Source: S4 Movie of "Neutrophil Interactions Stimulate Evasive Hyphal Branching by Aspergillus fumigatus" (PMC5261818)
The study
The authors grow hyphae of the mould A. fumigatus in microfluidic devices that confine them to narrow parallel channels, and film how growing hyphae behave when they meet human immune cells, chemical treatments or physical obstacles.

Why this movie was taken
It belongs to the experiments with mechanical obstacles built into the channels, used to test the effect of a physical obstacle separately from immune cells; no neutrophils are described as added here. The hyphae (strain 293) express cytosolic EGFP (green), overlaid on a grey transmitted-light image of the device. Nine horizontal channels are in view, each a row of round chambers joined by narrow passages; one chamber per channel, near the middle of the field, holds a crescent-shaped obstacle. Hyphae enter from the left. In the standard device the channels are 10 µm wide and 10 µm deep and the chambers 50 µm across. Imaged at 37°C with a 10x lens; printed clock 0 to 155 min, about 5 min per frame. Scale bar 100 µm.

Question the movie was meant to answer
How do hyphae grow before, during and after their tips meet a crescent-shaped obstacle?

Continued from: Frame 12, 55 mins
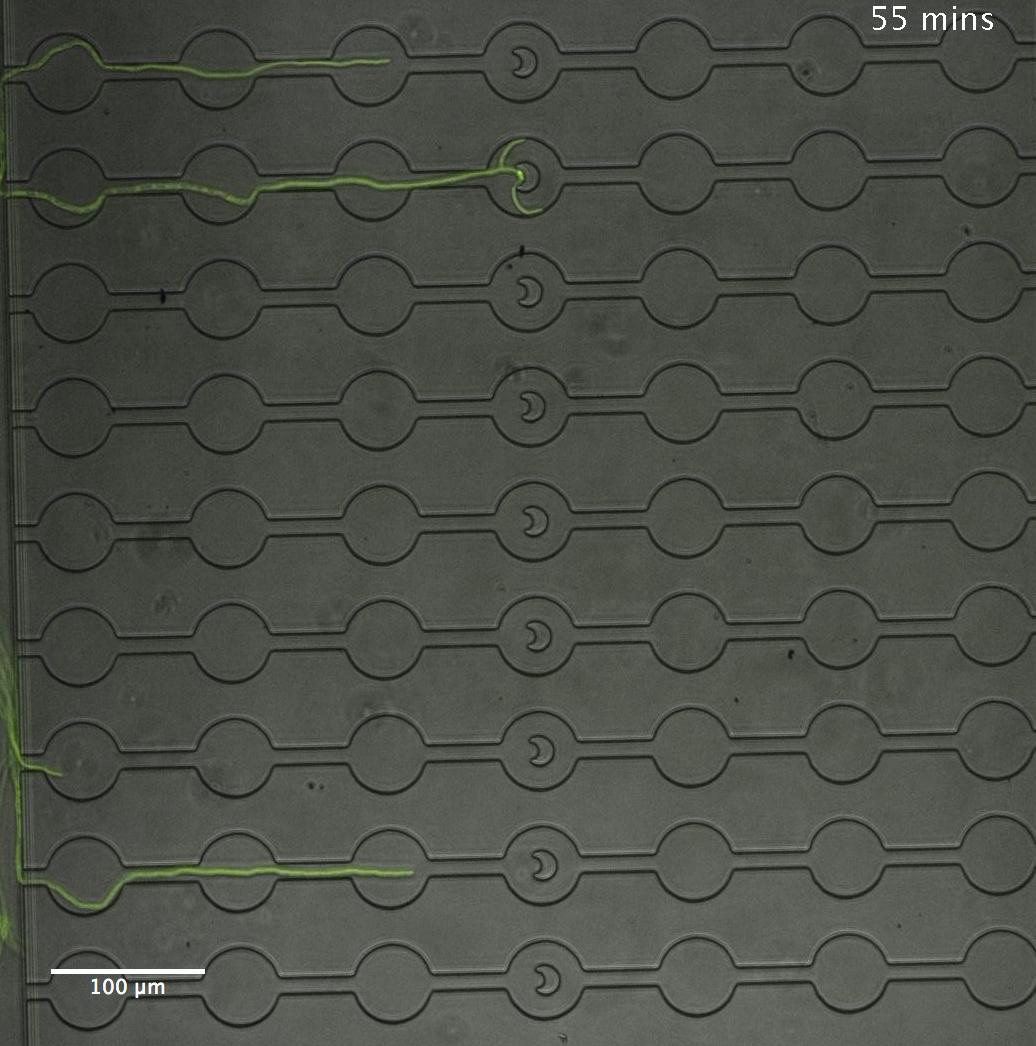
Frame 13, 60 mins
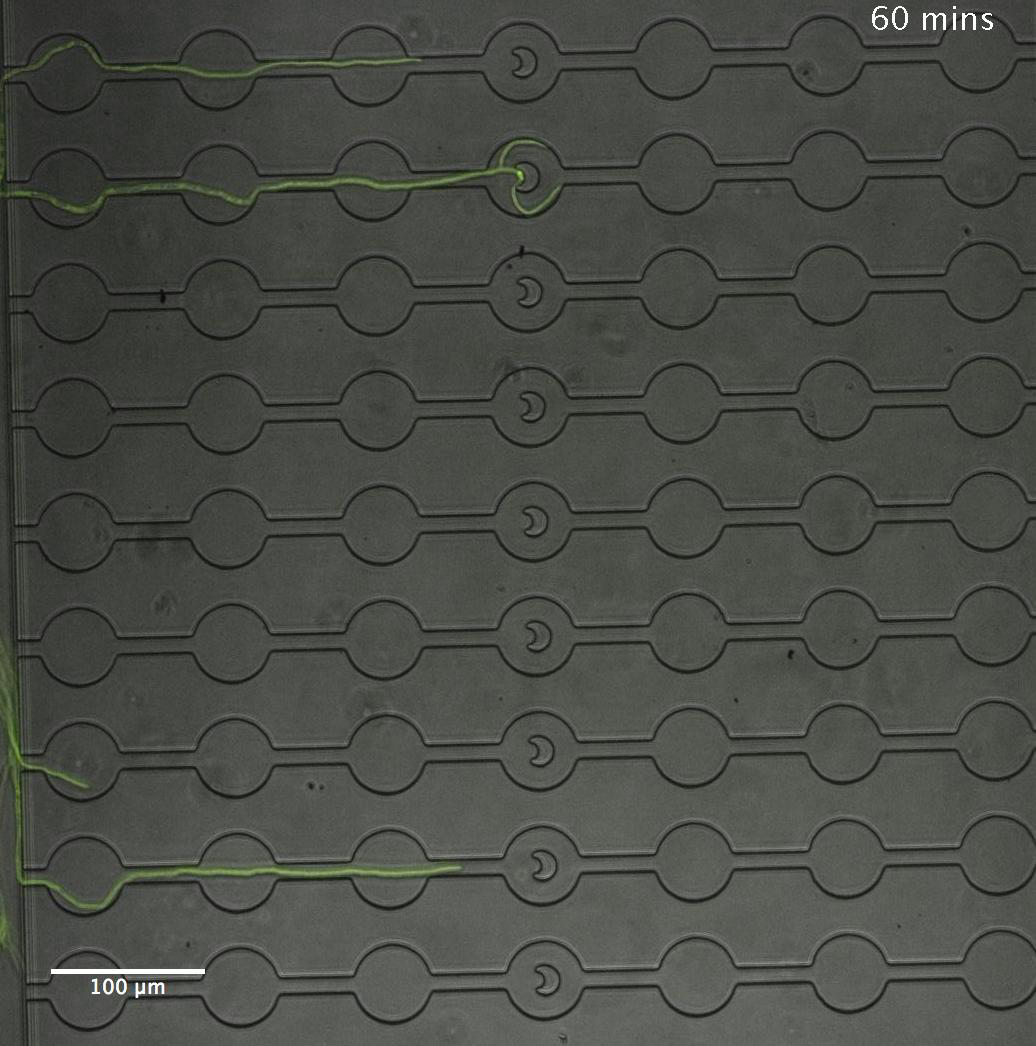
The split hypha is now getting around its crescent, with both tips rounding the outer wall toward the shared exit. The lower process gained about 20 µm, has cleared the obstacle and is close to the passage mouth. The upper branch gained about 15 µm and is just drawing level with the crescent's back. Continuous contact with the curved wall keeps turning each apex inward, so the geometry that blocked one axis now funnels two tips to the same outlet. Together they still make about 7 µm/min of tube. The lower tip is ahead, but a small lead is not yet dominance. The bright cytoplasm in the hollow has not advanced.

The eighth-channel hypha keeps its single axis at about 6 µm/min and is in the passage, roughly 50 µm from its crescent, so contact could come in 8-10 min. The top tip gained about 20 µm and is entering its last passage. The seventh-channel tip gained about 18 µm, slanting toward its chamber's lower wall. None has branched.

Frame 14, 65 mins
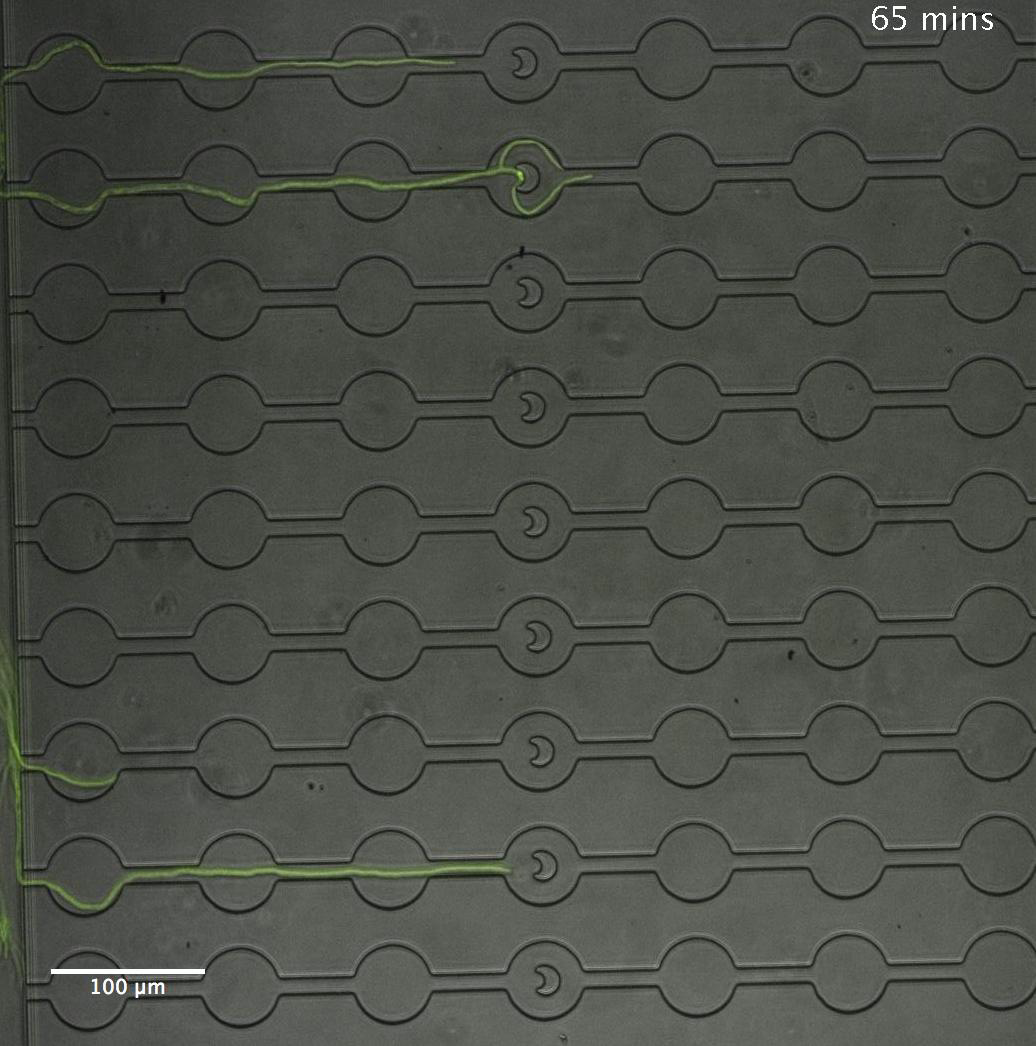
The split hypha has passed its obstacle: the lower process has left the crescent chamber and entered the exit passage, while the upper branch has rounded the wall to just short of the same mouth. Each gained about 18-22 µm, so both now extend at roughly 4 µm/min, close to the parent's speed before the collision. The length of tube made per minute has thus nearly doubled. Each branch, however, carries only about two-thirds of the parent's EGFP per unit length, as expected for a thinner tube, so cytoplasm is probably being added only slightly faster than before. That suggests the hypha has mostly shared its material between two narrower apices rather than doubled its output, though EGFP brightness is only a rough guide to volume. The lower tip keeps its lead, but the upper has not slowed, so neither is dominant. The trapped cytoplasm in the hollow still shows no advance.

The eighth-channel hypha, still single, gained about 33 µm and is roughly 15 µm from its crescent's horns, without slowing, again arguing against remote sensing. The top tip gained about 22 µm within its last passage. The seventh-channel tip curved up from the lower part of its chamber to the exit corner at its previous speed, without branching.

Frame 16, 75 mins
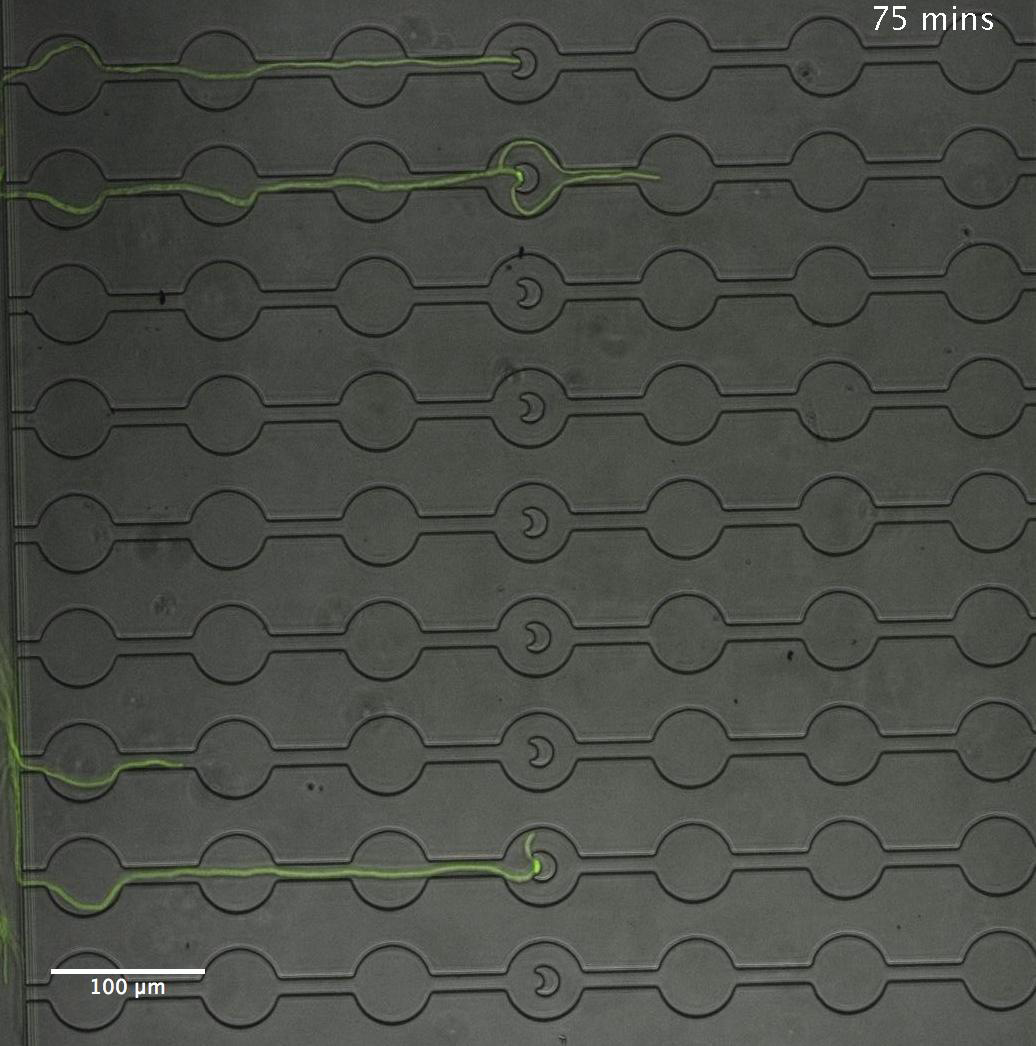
The eighth-channel hypha is the second to be trapped by a crescent, but so far it has answered differently, turning out of the hollow as what looks like one tip. By 70 min its apex had hooked up inside the hollow while the tube just behind, laid down 5 min earlier, bowed about 3 µm downward beside the lower horn, as if thrust back by its own growing tip. By 75 min a process about 20 µm long emerges past the upper horn. Growth fell from about 33 to 26, then 20 µm per 5 min, so loading the apex costs speed even when no split is visible. The process is probably the original tip steered along the obstacle's inner curve, though a branch from the trapped bend is possible. Bright EGFP again marks cytoplasm in that bend. So far, then, this trapped apex has escaped without a visible branch.

The second-channel hypha's two tips now share one passage, both near 4.4 µm/min, the leader just entering the next chamber, so close proximity has not suppressed either. The top tip has grown into its hollow without slowing clearly and now lies against the crescent's inner face. The seventh-channel tip advances unbranched along its passage.

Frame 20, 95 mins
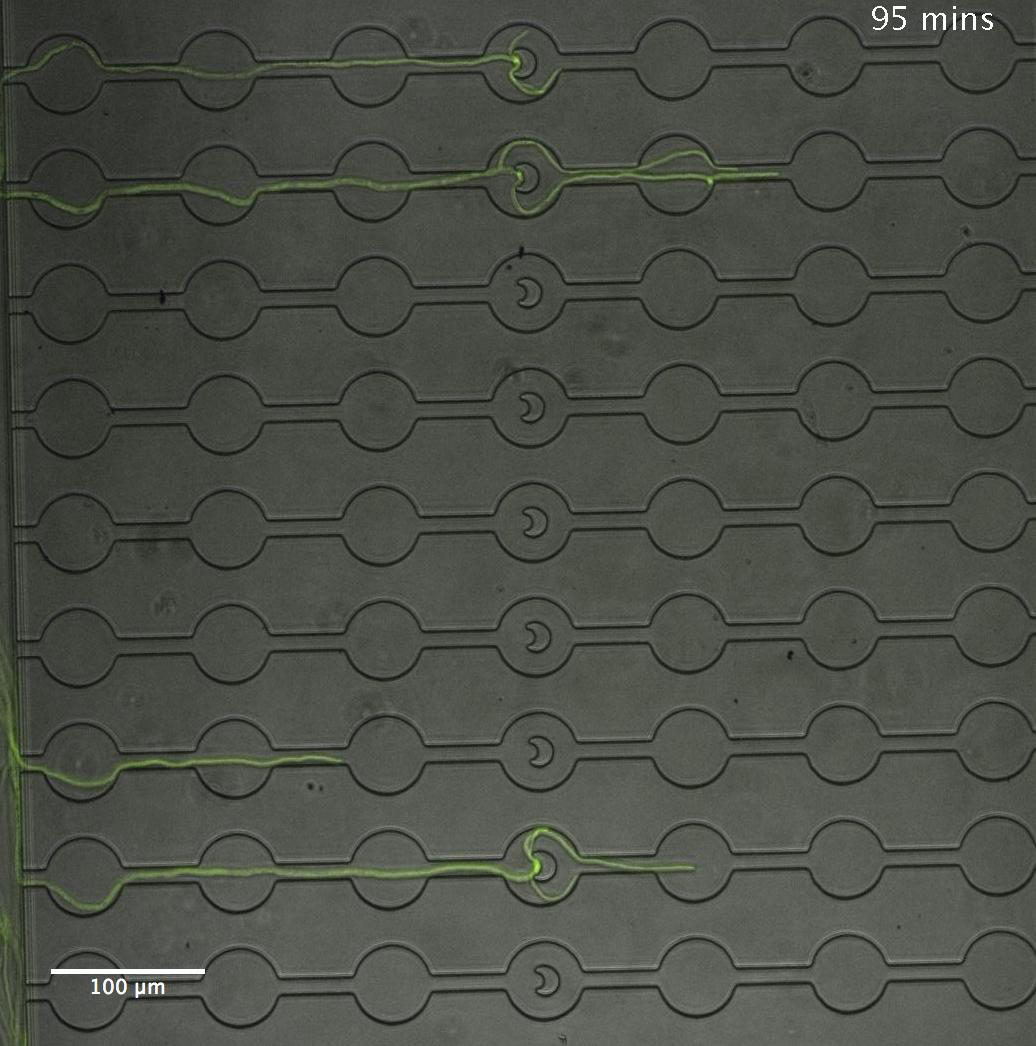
The second and third trapped hyphae have now also branched, so all three crescent encounters have produced growing tips on both sides. In the eighth channel two further processes are visible by 85 min, 10-15 min after trapping: one beside the lower horn, which now rounds the lower wall, and a thin one from the upper horn, which ran inside the first process's curve and met it at the chamber top by 90 min, where I lose it. The first is in the next chamber, at about 6 µm/min.

The top hypha lost all forward advance, but its apex hooked down the inner face by 80 min as the tube behind bowed up about 2 µm, and emerged past the lower horn by 85 min. A second process is just visible at the upper horn at 90 min. Here too the later branch comes off the bow's outer side. Accumulating vesicles or stretched wall might seed it there.

The second channel's leader ran into a chamber's exit corner at 85 min, slowing to about 10 µm per 5 min. A bright EGFP spot stayed at the corner while growth resumed beside it; whether the apex turned or a new one took over is unresolved. Its partner followed the upper wall to the same exit. The unobstructed seventh-channel tip gained about 104 µm, still unbranched.

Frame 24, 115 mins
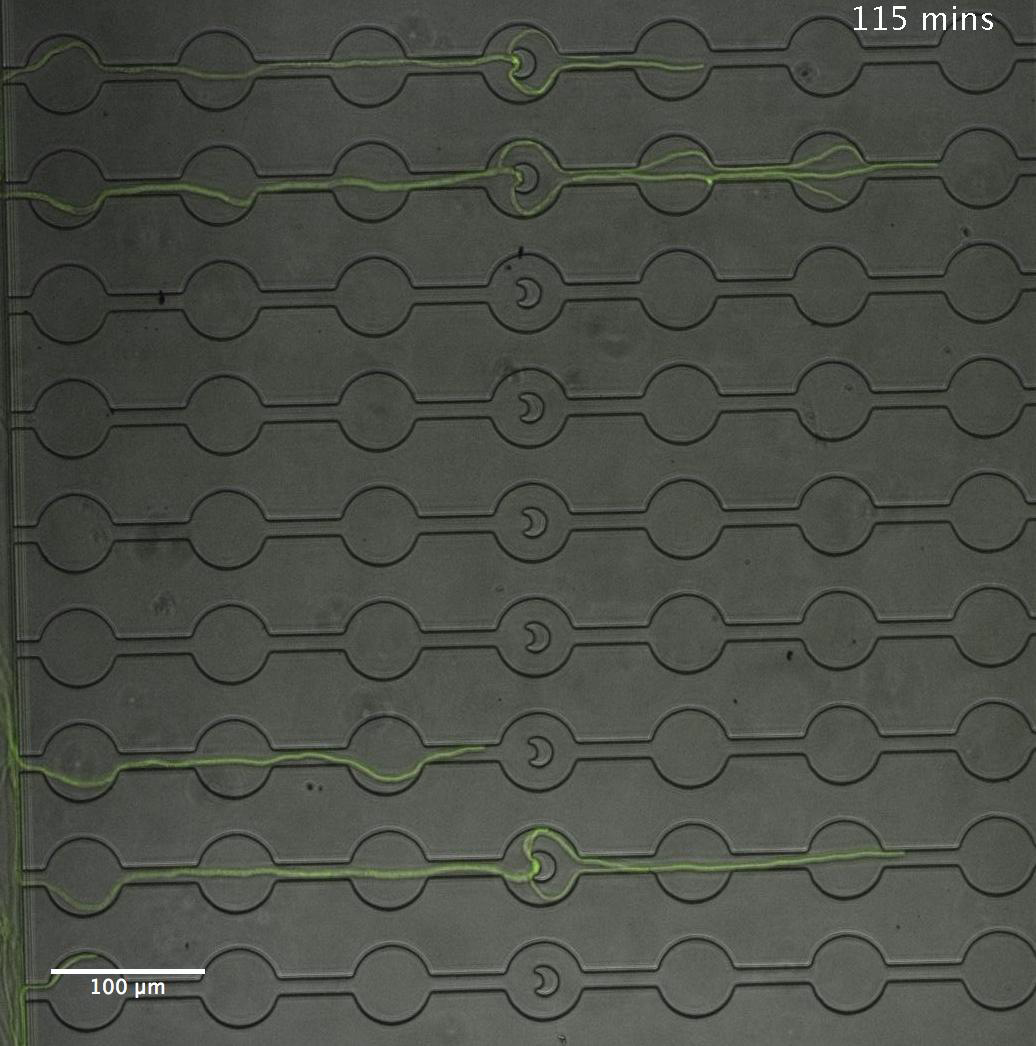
The hyphae that branched at their crescents are back to fast forward growth. In the top channel, the lower process rounded the crescent and now leads at about 4.7 µm/min, slightly above its parent's roughly 4.2 just before trapping. The thinner upper branch has followed the other wall into the same passage. The eighth-channel leader makes nearly 7 µm/min. Its lower partner entered the exit passage by 100 min and met the leader's tube; from 110 min a bright EGFP stretch stays put near the passage's end and I cannot resolve a tip beyond, so the partner may be blocked there.

The oldest part of the eighth-channel tube has dimmed and become patchy. Cytoplasm may be moving forward as vacuoles expand behind, although bleaching or defocus could contribute.

The second-channel leader gained about 103 µm and its partner follows the upper wall. A third, thinner tip came out along the lower wall of the passage by 105 min. It leads back toward the exit corner where the leader was blocked, so it may be a delayed branch from there, but the tubes overlap and its base is unresolved.

The seventh-channel tip was deflected off a chamber wall, still unbranched, and lies about 30 µm from its crescent. Another hypha has entered the ninth channel.

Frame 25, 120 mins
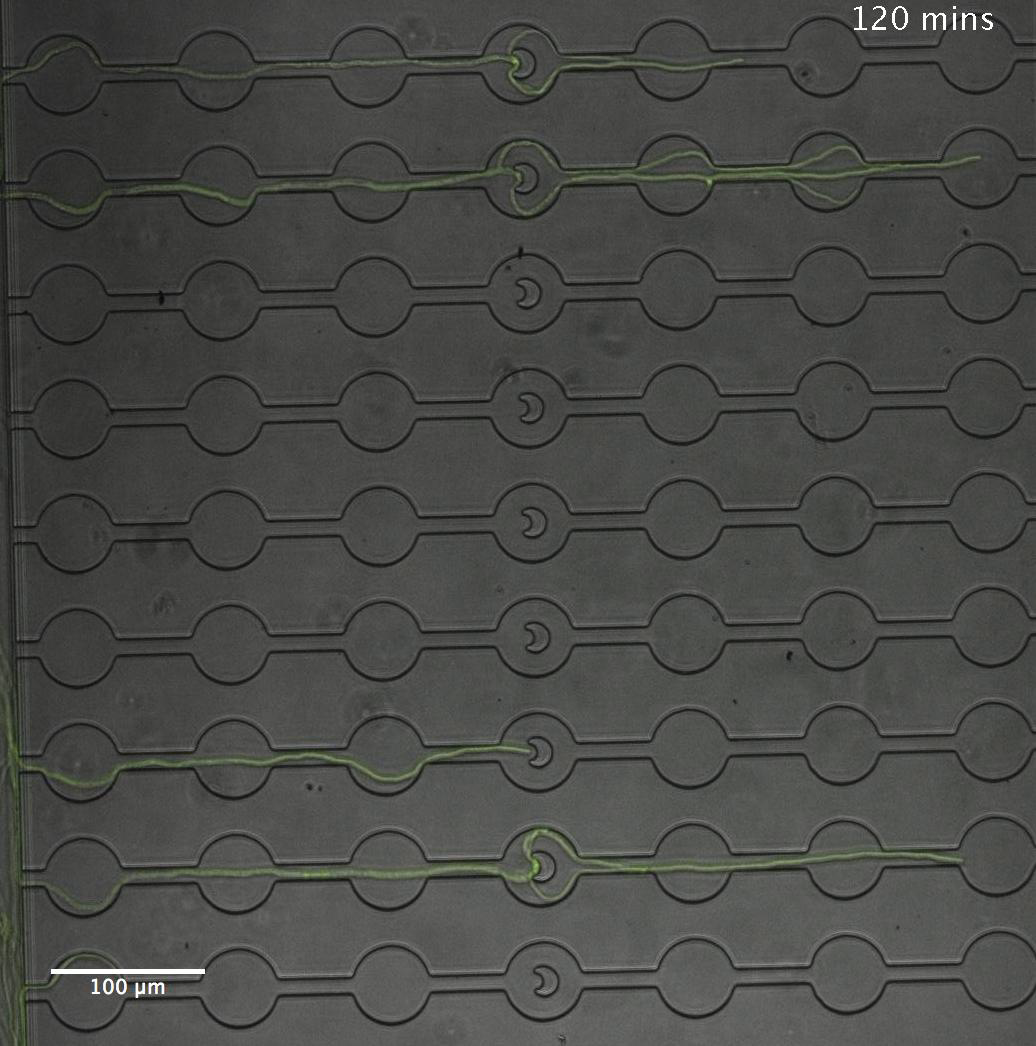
The fourth hyphal encounter with a crescent is starting. The seventh-channel apex has crossed the last open stretch to the mouth of the hollow, gaining about 29 µm (nearly 6 µm/min) with no slowing, bend or branch. Like the others, it probably keeps secreting along its existing axis until the wall loads it; whether it is already touching cannot be resolved. If it behaves like the previous three, it should hook, its tube should bow, and a second process should grow.

In the second channel, the third tip has followed the lower chamber wall round toward the exit, so it is a sustained growth site, although its origin is still unclear. The leader gained about 28 µm and is crossing the next chamber. The eighth-channel leader gained about 37 µm, over 7 µm/min, and the top leader about 26 µm, so both outpace their parents' approach speeds. Their older tubes probably still supply them well, with no lasting cost from being trapped.

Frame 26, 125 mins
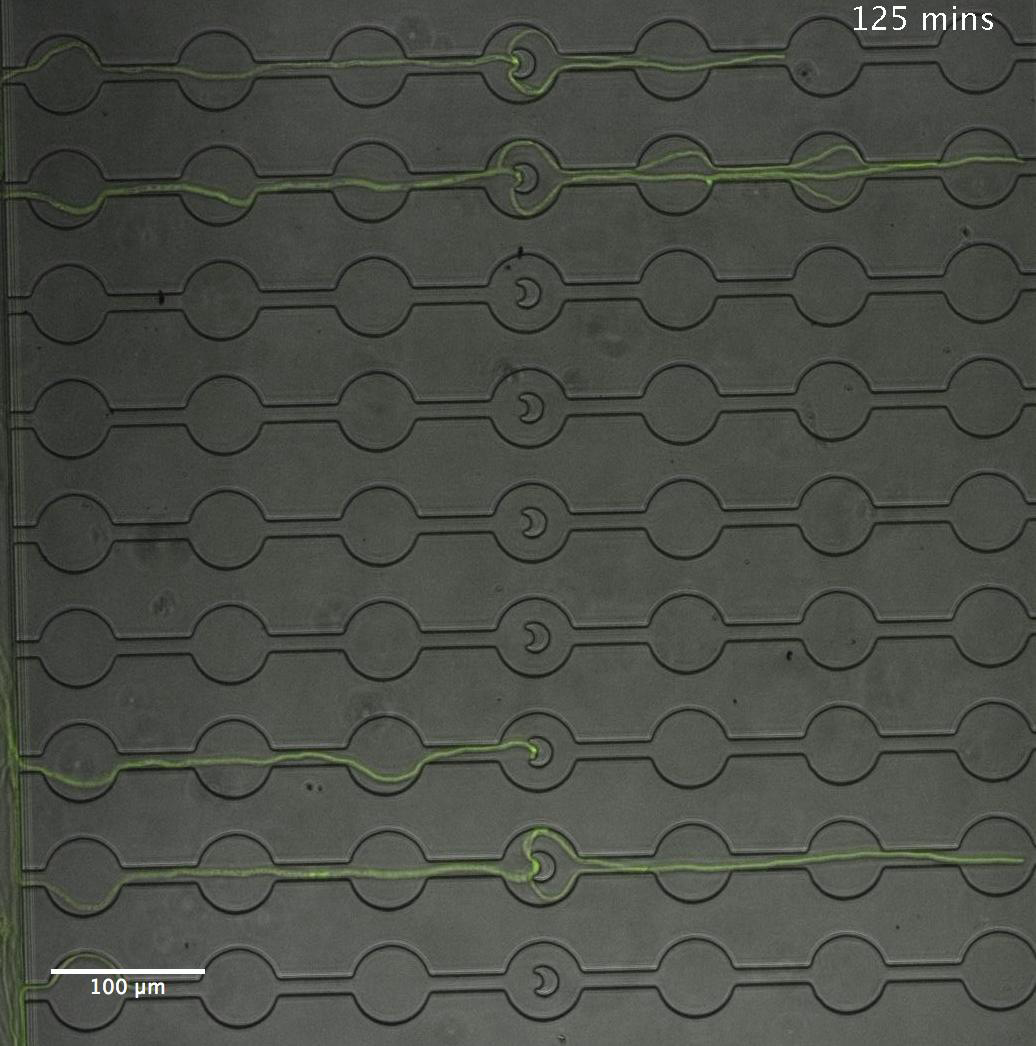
The seventh-channel hypha is now trapped. Its apex has entered the hollow and hooked downward along the crescent's inner face, adding only about 10-12 µm against 29 µm in the previous interval. The tube just behind, straight 5 min ago, has bowed upward by up to about 4 µm, as in the earlier encounters. So the apex is still being driven forward, probably by turgor, and is thrusting its own tube back; this is the clearest visible sign that it is mechanically loaded. Slowing only once the tip is inside the hollow again argues against remote sensing. Bright EGFP at the bend marks cytoplasm filling the hooked end. No second process is visible yet, so this is a deflected single tip. In the earlier encounters a second process became visible roughly 5-15 min after the apex entered the hollow.

The escaped hyphae show no such slowing over the same 5 min: the top leader gained about 26-29 µm, the second-channel leader about 28 µm and the eighth-channel leader about 40 µm. The slowdown is therefore local to the loaded apex, not a change in shared growth conditions.

